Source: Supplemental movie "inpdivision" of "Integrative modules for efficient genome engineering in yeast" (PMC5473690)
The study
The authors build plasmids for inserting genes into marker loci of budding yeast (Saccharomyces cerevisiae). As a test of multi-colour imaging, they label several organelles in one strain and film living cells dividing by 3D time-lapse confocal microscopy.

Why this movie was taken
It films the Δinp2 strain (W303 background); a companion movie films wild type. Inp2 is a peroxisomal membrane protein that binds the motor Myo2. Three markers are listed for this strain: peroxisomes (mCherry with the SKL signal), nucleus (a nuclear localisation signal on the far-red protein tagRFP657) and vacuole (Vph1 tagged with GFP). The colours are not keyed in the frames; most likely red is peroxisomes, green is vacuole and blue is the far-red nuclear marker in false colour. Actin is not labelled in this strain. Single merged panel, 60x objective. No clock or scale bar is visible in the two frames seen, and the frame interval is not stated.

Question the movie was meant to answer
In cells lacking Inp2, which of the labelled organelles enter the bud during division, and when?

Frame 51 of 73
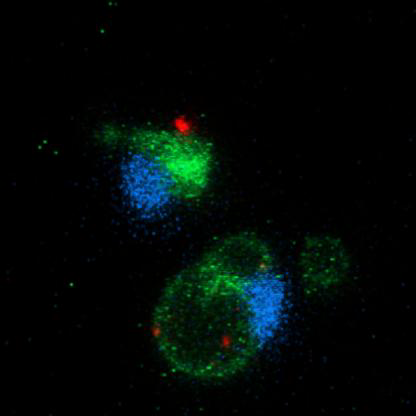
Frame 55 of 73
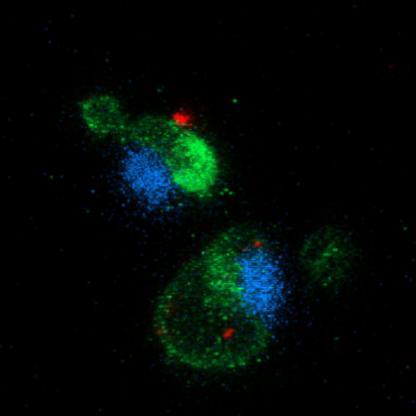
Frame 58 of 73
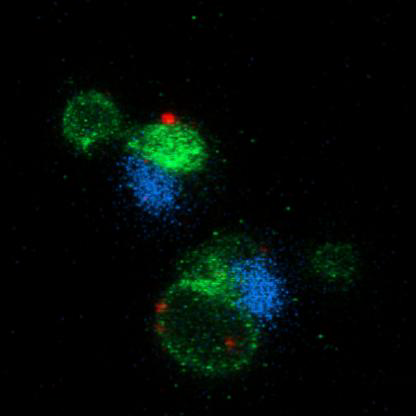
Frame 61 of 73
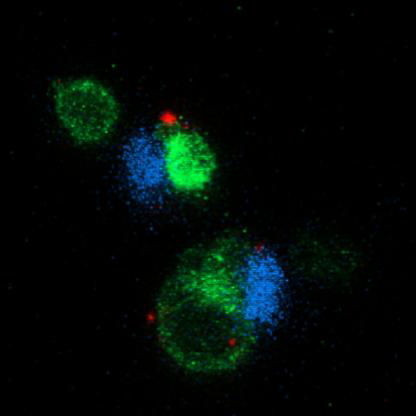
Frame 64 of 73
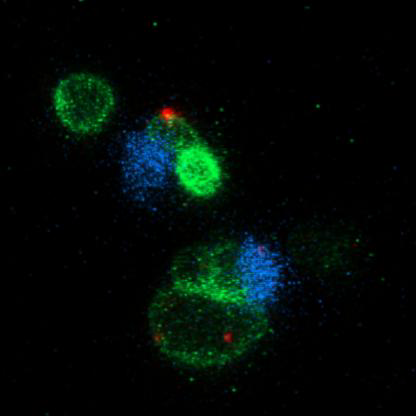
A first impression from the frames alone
The peroxisome cluster steps budward during the vacuole transfer, then stops. Seen: after early drift the cluster holds nearly the same place from about frame 21 to 54. It then moves toward the bud by roughly a fifth of the mother's width (estimated by eye) over frames 54-58 and stays near the new position, with only a slight further creep. The nucleus does not make a matching net shift, so drift of the whole cell is a poor explanation. The step coincides with the dim vacuole lobe being drawn through the neck. Inference: the anchor gives way briefly, or the cluster is dragged by contact with the moving vacuole or its membrane flow. Residual Myo2-dependent movement without Inp2 is a less likely alternative. Passive coupling to another organelle would be a weak Inp2-independent force.

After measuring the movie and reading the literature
A peroxisome clump slides briefly toward the bud
In one yeast cell lacking the peroxisome motor receptor Inp2, the peroxisome clump slid about 0.8 micrometre along the mother's edge toward the bud while the bud's vacuole filled, but the only other dividing cell in view showed no clear, lasting repeat.

The decisive tests cannot be run here: there is no vac17 or inp1 strain, cell-wall marker or z-data. The one internal repeat is ambiguous. What follows rests on one clear event in one of two dividing Δinp2 cells.

Inp2 links yeast peroxisomes to the motor Myo2; without it they stay in the mother. Did one stranded cluster still step toward the bud during vacuole inheritance?

The movement is real. The cluster held x about 182-188 until frame 54, slid to about 167 by frames 58-59 and stayed, creeping a little further. Against three peroxisomes in the neighbouring cell, the budward shift is 24, 11 and 21 pixels, so drift does not explain it. The upper nucleus kept its horizontal place. By the figure's scale bar this is roughly 0.6-0.9 µm. It spreads over about five frames, perhaps 20 minutes if the paper's average timings apply, so it looks like a slow slide and not a motor run (inference).

It overlaps the second half of bud-vacuole filling and ends with it. That timing is the main case for vacuole drag. When the lower cell sent vacuole into its bud around frames 25-30, the peroxisome beside its feeding lobe leaned budward by only 3-10 pixels, depending on reference, and this was not clearly held by frames 33-36. That is neither a clear repeat nor a clean negative. Around frames 64-65, long after transfer, a peroxisome in the lower cell moved 14-15 pixels budward relative to another, so such moves do not need vacuole transfer. An earlier large move there, at frames 51-54, pointed away from the bud. Wild-type mother peroxisomes wander comparably, but they have Inp2 and linking there is rough.

The prior stillness needs care too. In frames 43-50 the nucleus and vacuole moved about 10 pixels budward while the cluster stayed; the slide largely restores the earlier arrangement. Out-of-plane tilt remains possible because no wall is visible; in-plane rotation is excluded because the bud did not swing.

The paper reports only that peroxisomes are not inherited while vacuole timing is normal. Its Fig. 2C shows this cell before and after without comment; the supplement has nothing on it. The nearest published result opened is that retained peroxisomes can gather near the neck when the Inp1 tether is altered (PMC7659723).

Verdict: the observation is confirmed once; its cause is untested. Ordinary repositioning is the most likely account, and vacuole drag stays open.

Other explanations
1. Dragging or pushing by the vacuole as it drains into the bud (reader's reading), about 22%. For: cluster beside the vacuole edge, shared end-point with filling, weak 3-10 px budward lean in the second cell. Against: no lasting repeat there; a similar budward move without transfer; one clear event; contact unresolved.

2. Mother tilt or reorientation, about 13%. In-plane rotation is excluded: about 25° would swing the bud, about 80 px away, by about 35 px, and its centre moved only a few px vertically over frames 53-59. Roll about the mother-bud axis is disfavoured because the cluster moved along that axis. Out-of-plane tilt is not excluded: no wall marker or z-data, and the authors' hand-drawn mother outline later looks different.

3. Inp2-independent Myo2 movement or relaxed anchoring, about 8%. For: altered Inp1 tethers let retained peroxisomes gather at the neck (PMC7659723). Against: slow, stops short of the neck; actin, Myo2 and Inp1 are not imaged.

4. Stage drift, focus or tracking error, about 2%. Rejected by fiducials and steady intensity.

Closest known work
Nearest: PMC7659723 (opened by keyword). Pex3-Inp1 tethers peroxisomes to the plasma membrane; with minimal or artificial tethers peroxisomes stay in the mother but often cluster at the bud neck, and extra cortical contacts are suggested to fix position. Same: retained cortical peroxisomes can shift their place toward the neck. Differs: inp1 mutants, positions rather than a single-cell slide, no vacuole link. What is left as new is one slow slide in one Δinp2 cell that coincides with vacuole filling.
PMC8640217 (opened by keyword): review of yeast peroxisome contacts; the vacuole contact described is in Ogataea polymorpha. No such displacement in the passages read.
PMC6719073 (opened by keyword): Hansenula inp2 cells can still segregate peroxisomes; another yeast, entry into the bud.
PMC8627559 (opened by keyword): peroxisomes enter at bud emergence, vacuoles next; no inp2 passage returned apart from references.
PMC2171609 (original Inp1 paper): not in the open collection, so classic movies of cortical peroxisome mobility were not checked.

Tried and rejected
Stage drift: rejected with three fiducial peroxisomes. In-plane rotation: rejected by bud geometry. My own first claim that the second cell showed no step (x 276→278) was not corrected for drift; with four references it became a 3-10 px budward lean, so I withdrew 'no step'. My first use of the 16 px move at frames 51-54 as an equal budward move was also wrong: it pointed away from the bud.

Lower-cell tracking in a check failed through wrong start coordinates and was redone in a check. The inscribed-circle mother centre and silhouettes follow organelle signal, not the wall. A 12x gain view gave no cell wall, only haze and codec blocks. The angular kymograph showed no vacuole edge clearly moving with the cluster. Searches found no report of this coupling. Cannot be run here: vac17 or inp1 comparison, 3D tracking, wall outline, more Δinp2 cells.

